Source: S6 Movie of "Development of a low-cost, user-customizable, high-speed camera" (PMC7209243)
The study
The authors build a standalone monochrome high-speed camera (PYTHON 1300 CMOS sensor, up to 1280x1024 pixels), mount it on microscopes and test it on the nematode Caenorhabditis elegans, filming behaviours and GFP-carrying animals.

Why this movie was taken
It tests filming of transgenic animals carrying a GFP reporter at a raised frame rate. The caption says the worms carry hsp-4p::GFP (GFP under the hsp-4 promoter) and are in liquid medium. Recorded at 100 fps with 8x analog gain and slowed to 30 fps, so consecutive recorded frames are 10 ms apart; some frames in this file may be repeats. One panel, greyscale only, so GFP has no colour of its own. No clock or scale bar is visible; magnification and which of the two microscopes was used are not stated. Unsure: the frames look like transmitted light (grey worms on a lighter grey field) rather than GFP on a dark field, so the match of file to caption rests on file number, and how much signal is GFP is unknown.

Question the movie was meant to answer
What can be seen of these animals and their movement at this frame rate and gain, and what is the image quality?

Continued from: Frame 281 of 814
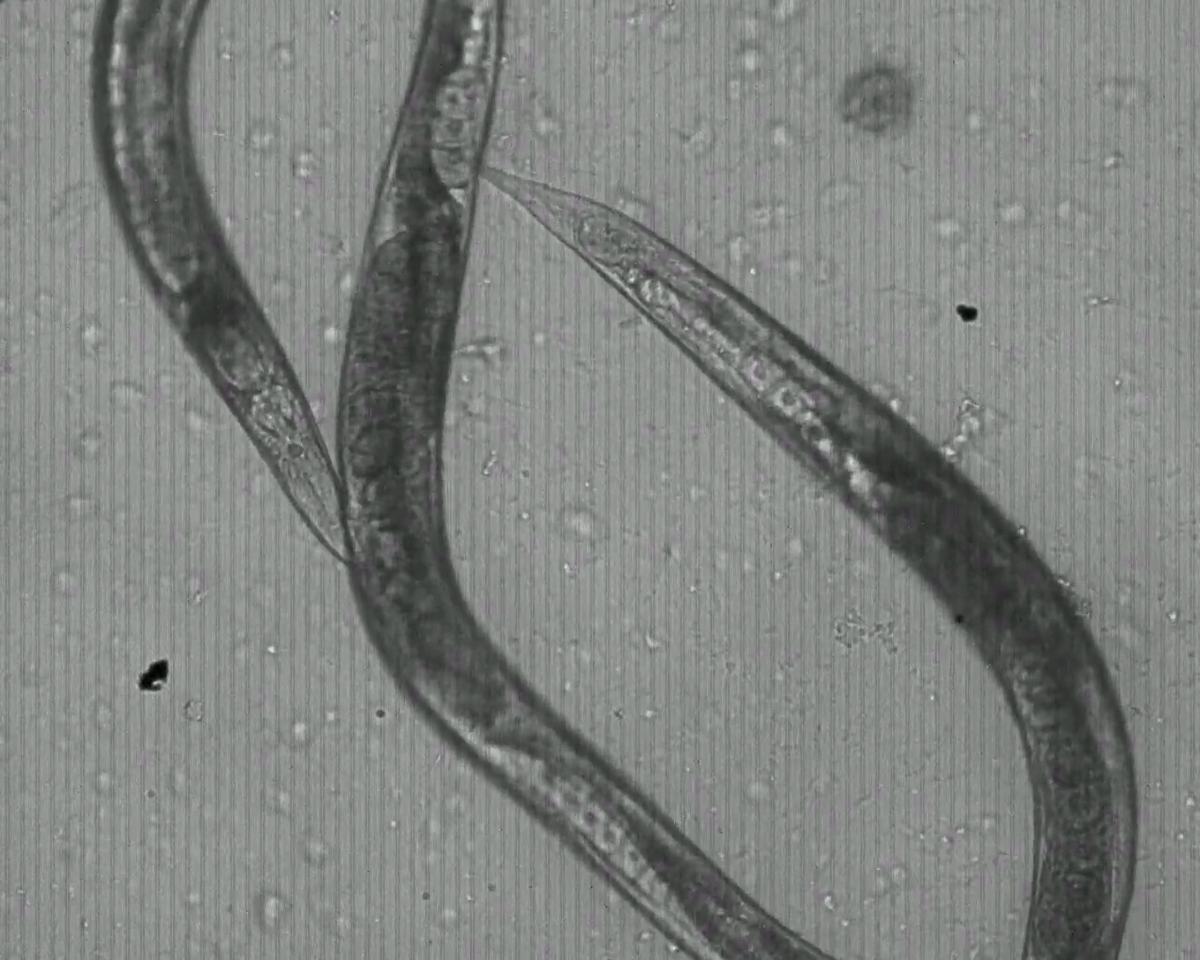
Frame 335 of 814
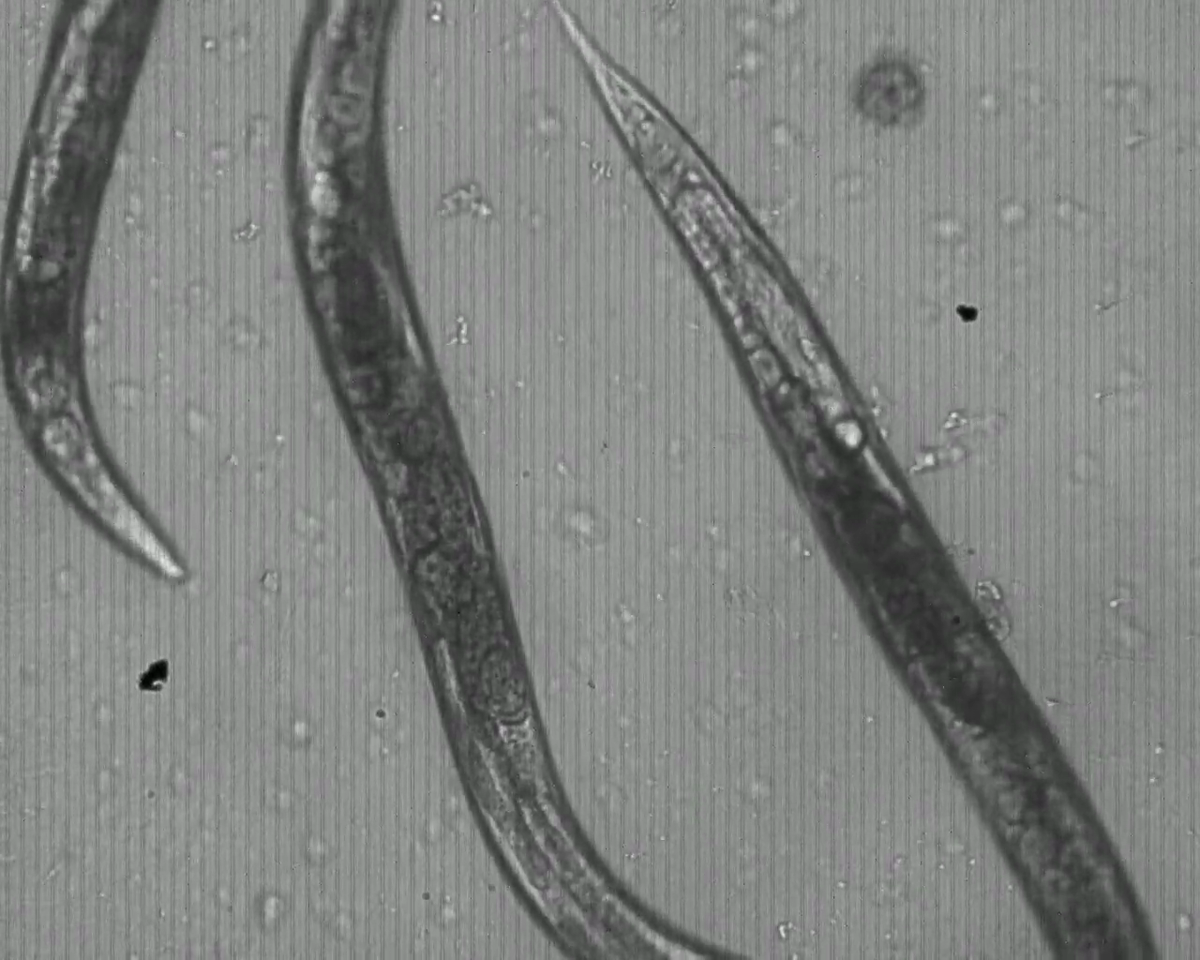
The second worm carries its strong bend out of the dark mid-body toward the oocyte-like row on the far side from its pale end, while a same-sided bend forms in the pale stretch. The nearly straight body between them has only a hint of counter-curve. This fits muscle activity starting at the pale end and running away from it, with a new bend beginning within at most 0.54 s. Oval outlines in its mid-body are probably embryos in the uterus.

As that mid-body sweeps away, the third worm's tip comes free and its body straightens. Its neck then hooks strongly where the pharynx meets the dark front gut, with nothing pushing it, so the hook must come from its own muscle. Two bulb-like outlines beside the gut favour pharynx and head. The older bend has faded farther back before the new one appears at the neck, so this is probably a head-led stroke starting rather than a wave arriving from behind.

The largest worm's gut bend flattens, leaving a slight tailward curve, and the whip tail swings off its neighbour. Debris follows its retreating flank, showing that the worm drags liquid with it.

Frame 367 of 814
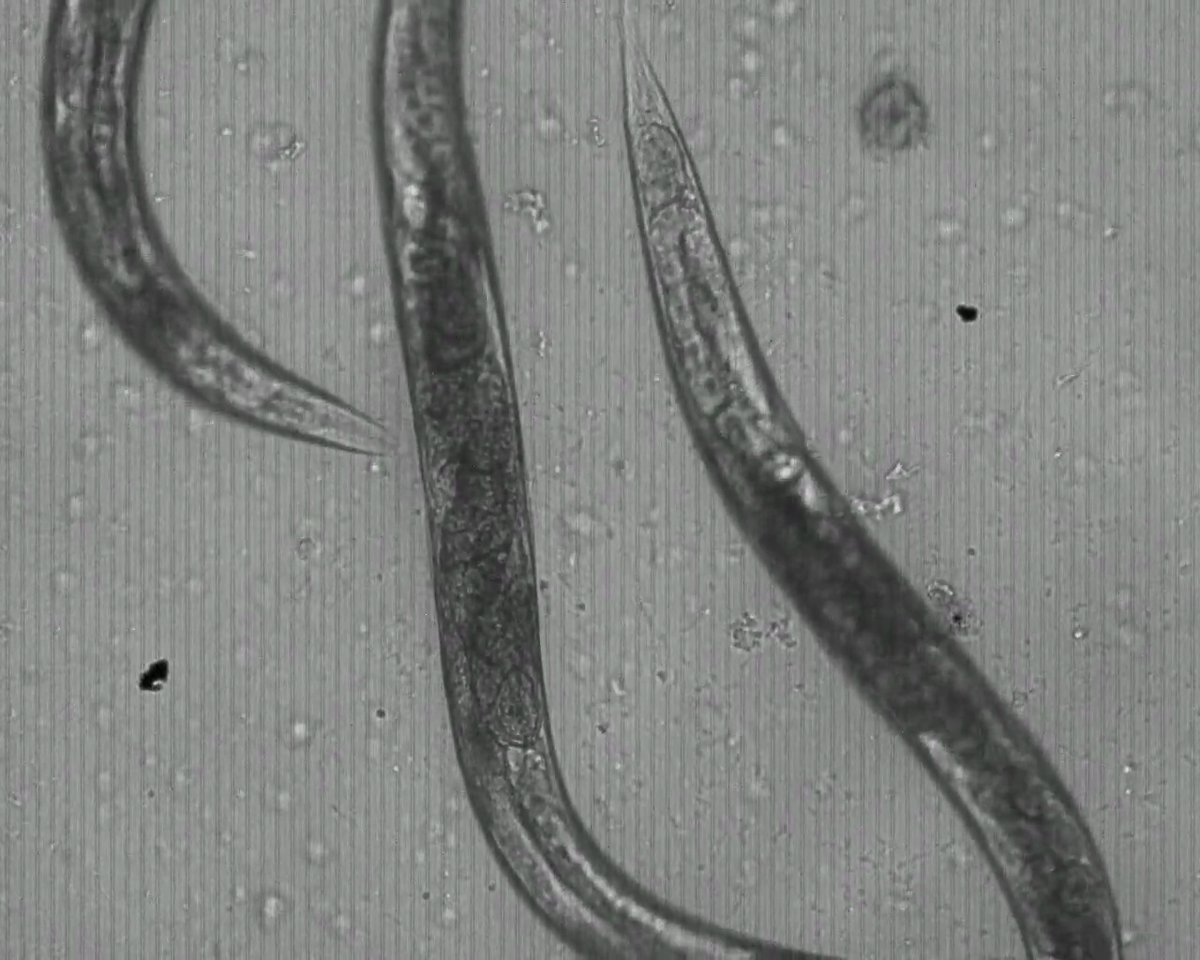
The third worm drives its pale end forward as its strong bend runs the other way. The curve lay where the pale end meets the dark front gut and now sits behind that dark patch, as expected if muscle contraction passes rearward along one side. With the head reading this is forward swimming. The tip moves fastest midway and slows just short of the second worm's flank. No contact or deflection is clear, so the stroke may simply be ending.

The second worm straightens its oocyte-like and mid-body stretches while its next bend deepens near the embryo-like ovals, again supporting a wave starting at its pale end. Its sideways sweep pushes nearby debris ahead.

The largest worm re-forms a bend at the front of its pale tail region, with a counter-curve headward of the gut, making an S. Against distant debris its gut swings mostly sideways, by roughly two-thirds of a body width, and gains little ground headward, so this part of the stroke yields little thrust. All this takes at most 0.32 s.

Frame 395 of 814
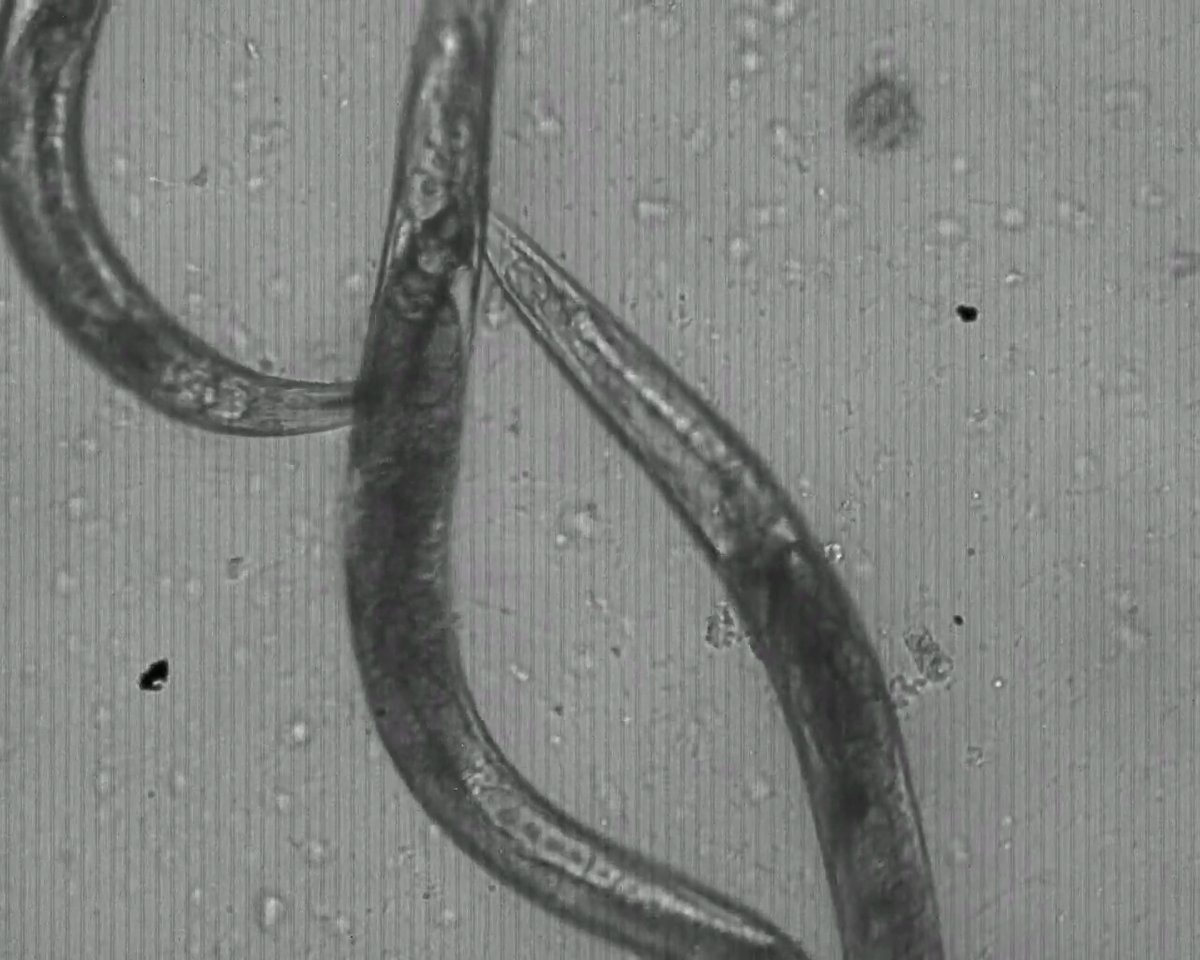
The largest worm starts the opposite half-stroke. The counter-bend that lay headward of its gut now occupies the dark gut, while the old bend in its pale tail straightens, as expected if contraction passes tailward on the other side. The whip tail blurs as it sweeps to the second worm, where it meets or passes beneath that body. The compartment row again crosses the flank, so the worm is still rolling.

The second worm carries its bend from the embryo-like ovals into its dark mid-body, continuing the wave away from its pale end.

The third worm does reach the second worm's flank, soon after I reported no contact. Its tip stays there and its neck flexes more sharply, probably partly pushed. Nose touch often triggers reversal in other work, but no clear withdrawal appears.

Most displacement comes late, in all three worms and nearby debris together; independent nervous systems should not synchronise this way, so skipped frames or liquid flow may contribute, making late speeds unreliable.

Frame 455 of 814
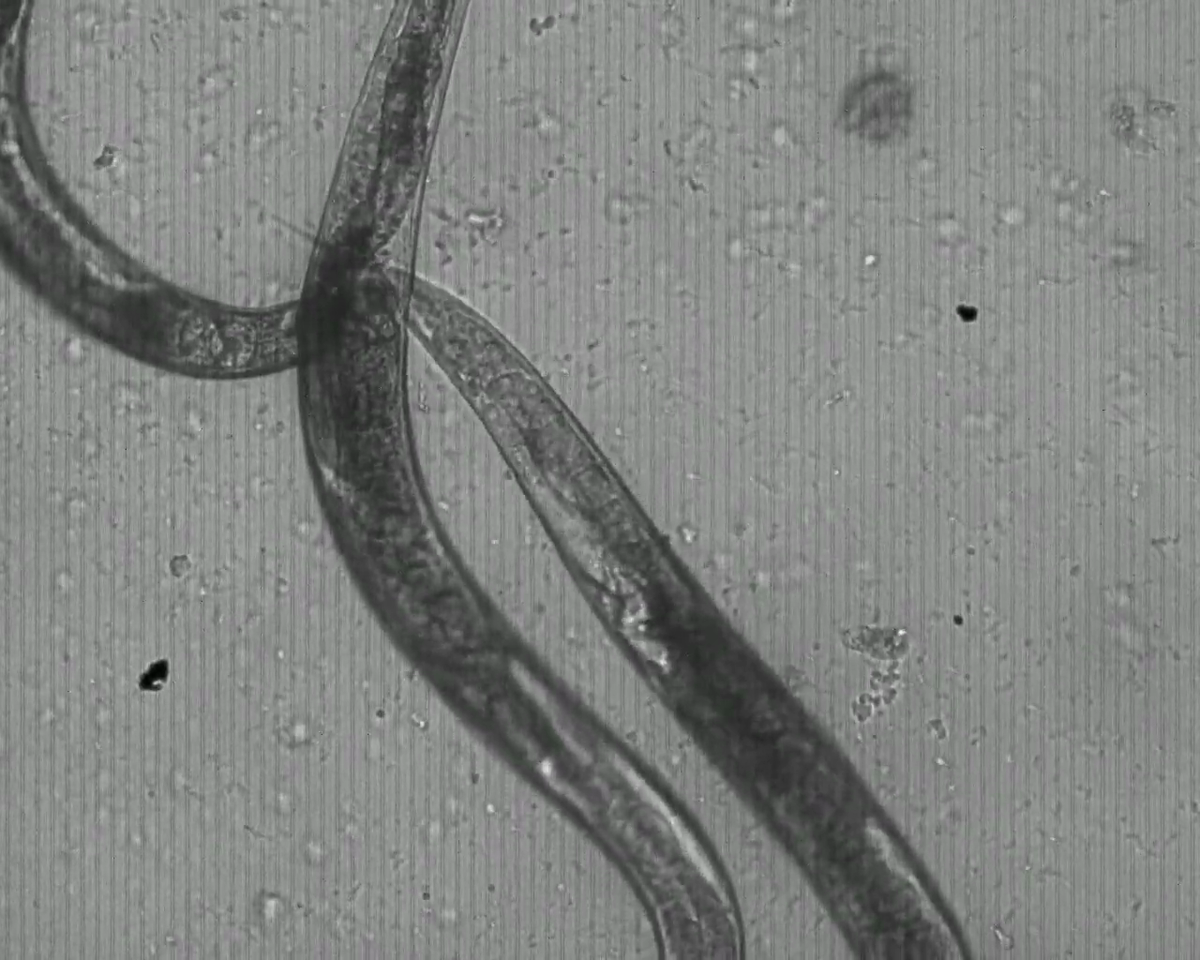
The largest worm completes a bend that runs down the body. The outward curve shifts from the dark gut through the pale tail region toward the tip, and the gut then straightens and sweeps toward its neighbour, mostly late. Contraction probably passes tailward as muscle behind it relaxes, supporting forward swimming; debris follows the retreating flank. Its tail whip now emerges beyond the second worm's far side, so the bodies cross at different depths, strengthening the tail reading. Its oocyte-like row shows crisp cross-walls, then drifts inward as the roll continues.

The second worm keeps sending its wave the same way as before. Its strong bend leaves mid-body for the stretch away from its head, which is out of view, while an opposite bend grows on the head side beyond the oocyte-like row, making an S. This is the alternation expected of forward swimming: one muscle side finishes its stroke toward the tail as the other begins nearer the head. The body barely slides lengthwise, so this stroke gives little visible thrust. A brief notch on its concave flank may be the vulva or a cuticle fold.

The third worm's head overlaps the second worm more without buckling or withdrawing, so my "partly pushed" reading weakens.

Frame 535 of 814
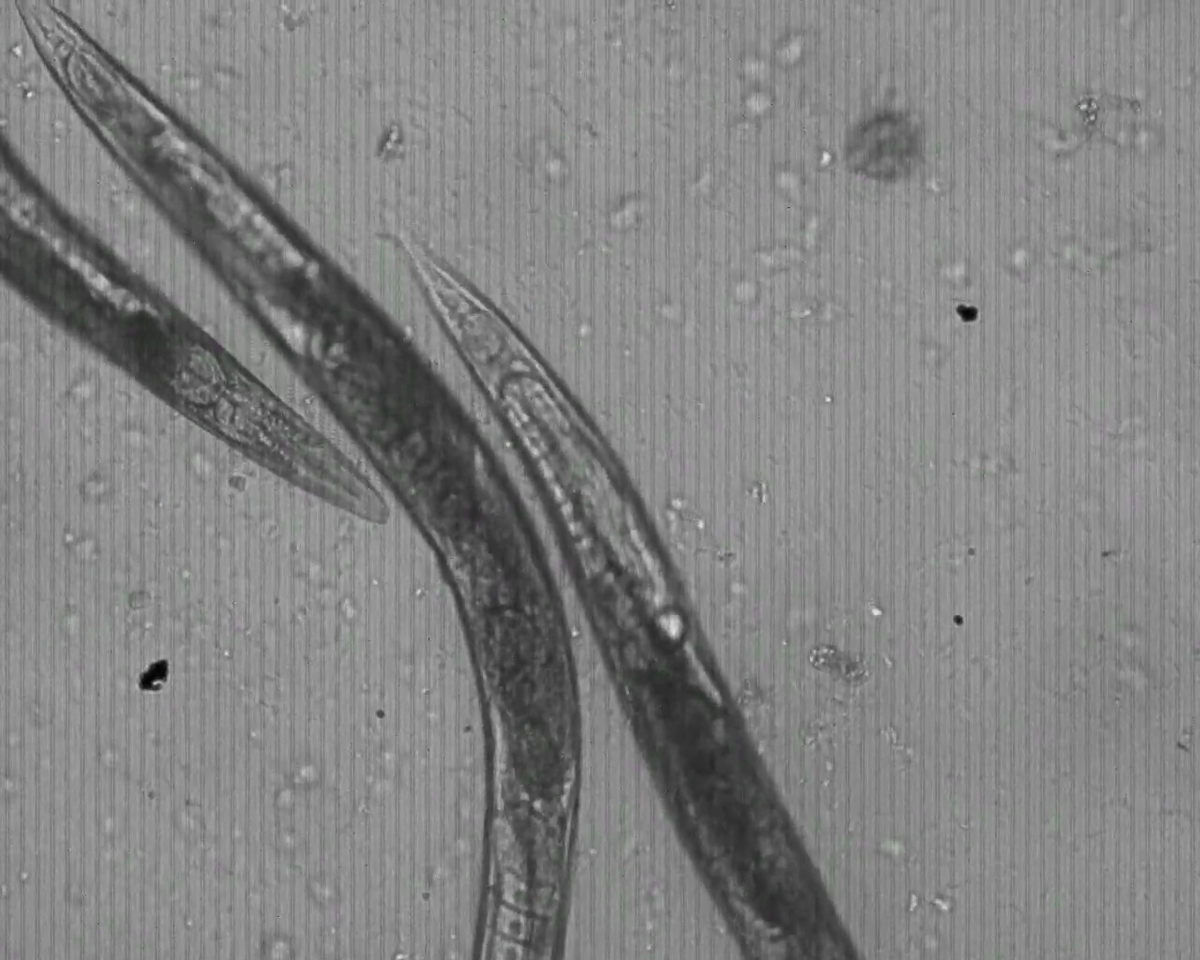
The second worm sends both bends of its S toward the end now entering view: the leading bend runs out as that end straightens, and the opposite bend follows into the dark mid-body. Midway, the body on both sides of the crossing swings so fast that its tissue blurs. The newly visible tip is finely pointed, with an arched gonad outline close behind it, so it is the tail; the lined head lies on the other side of the oocyte-like row, out of view. Both bends therefore run from head to tail, as in the earlier strokes, and the body slips slightly the other way, as expected if successive muscle contractions push water past the tail in forward swimming.

The largest worm forms a strong bend headward of its gut, then passes it tailward as a shallower arc. Its whip tail comes free of its neighbour. The bright body beside the gut ends up on the opposite flank, so the worm is still rolling.

The third worm opens its C, probably as concave-side muscle relaxes. Its blunt head emerges mainly because the neighbour swings away, without clear withdrawal. A rounded bulb just ahead of its gut and lines running to the tip fit a pharynx, firming the head reading.

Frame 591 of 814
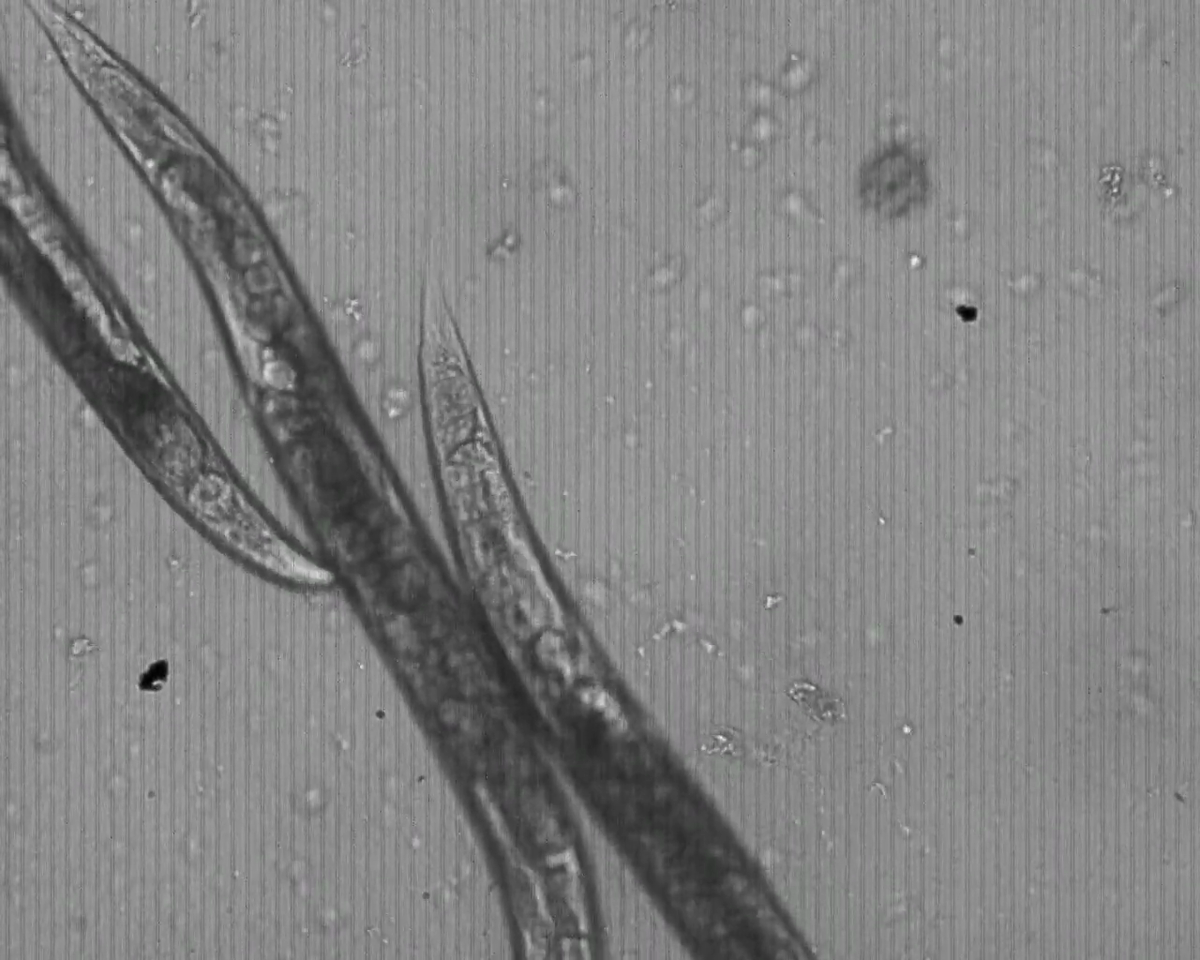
The largest worm begins the opposite half-stroke. Its tail region, outwardly arched, reverses curvature as a new bend forms near the front of the dark gut and spreads tailward, swinging the whip tail around. Muscle on the previously stretched flank is probably shortening while its antagonist relaxes. Debris follows the retreating flank, showing water drawn in behind it. The bright body beside the gut moves toward the midline, so rolling still accounts for some of the apparent bend.

The second worm passes its mid-body bend into the pale tail region and straightens behind it, supporting forward swimming, although some curvature remains near the oocyte-like row. Its mid-body sweeps toward the third worm, and the largest worm closes the gap behind it.

The third worm starts curling its neck before touching its neighbour, so active contraction is likely; the hook sharpens late, once the approaching flank meets its head, when pushing probably adds. No withdrawal is visible within this interval of at most 0.56 s. The head tip's late brightening is more likely focus or refraction than GFP.

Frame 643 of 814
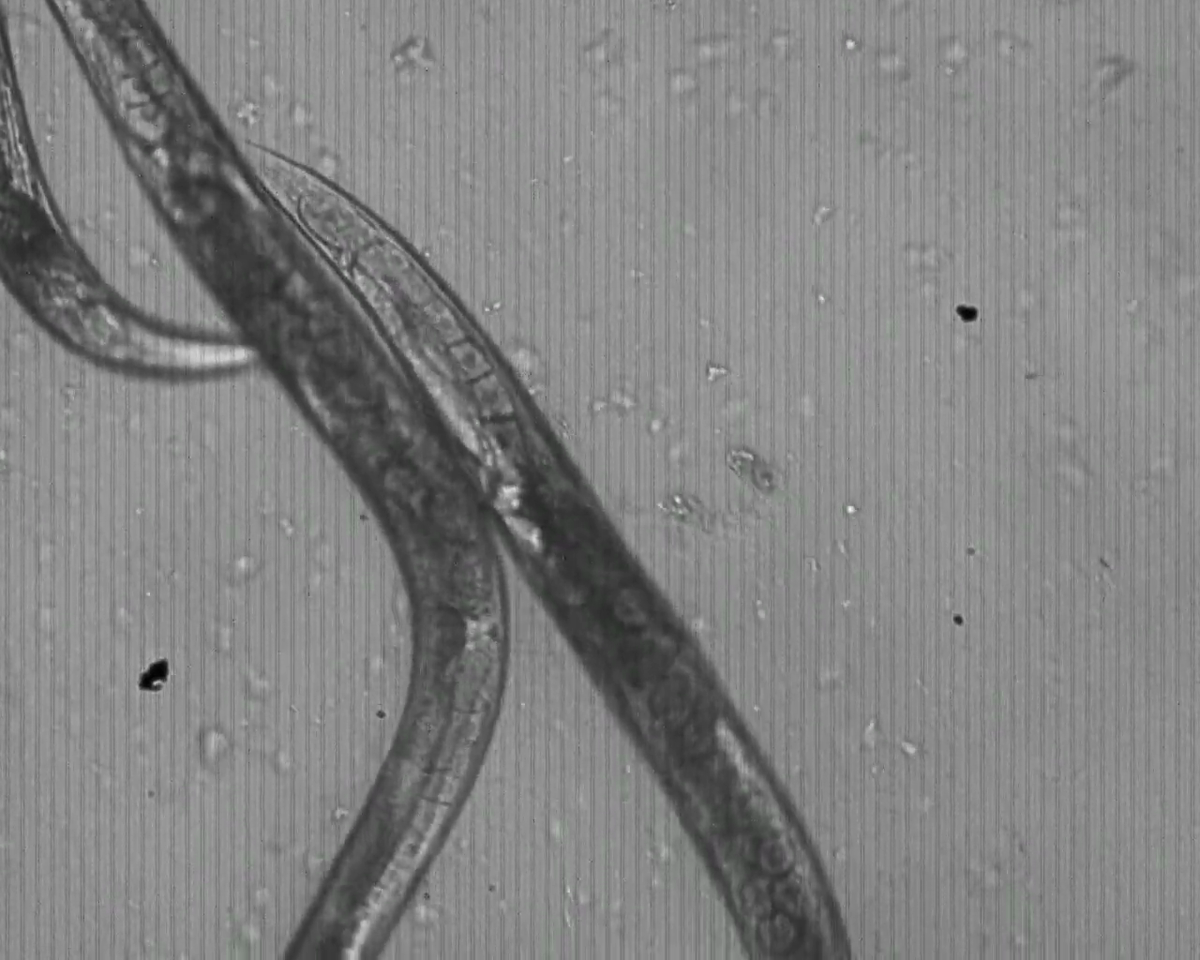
The largest worm completes its new half-stroke. Its whip tail sweeps first and fastest, blurring on the way to its neighbour's flank; the outward bend then leaves the dark gut, which straightens, and settles into the pale tail region. A bend on the same side of view appears headward, so the next stroke is probably starting within at most 0.52 s; because the body keeps turning, it need not use the same muscles. The bright body crosses to the concave flank as the oocyte-like row reaches the outer one, so rolling continues. The row's bright beads become crisp cross-walls on refocusing, again favouring refraction over GFP. Rounded outlines headward of the gut are probably embryos.

The second worm straightens its tail region as a strong bend deepens where the oocyte-like row meets mid-body. The bend edges tailward and its headward body swings aside, but it advances only about half a body width relative to debris, much less than the large late shift that debris and worms share.

The third worm hooks its neck harder while its tip stays beside that flank, and curvature spreads toward its front gut. Active contraction plus a pinned tip would explain this; no withdrawal is visible.

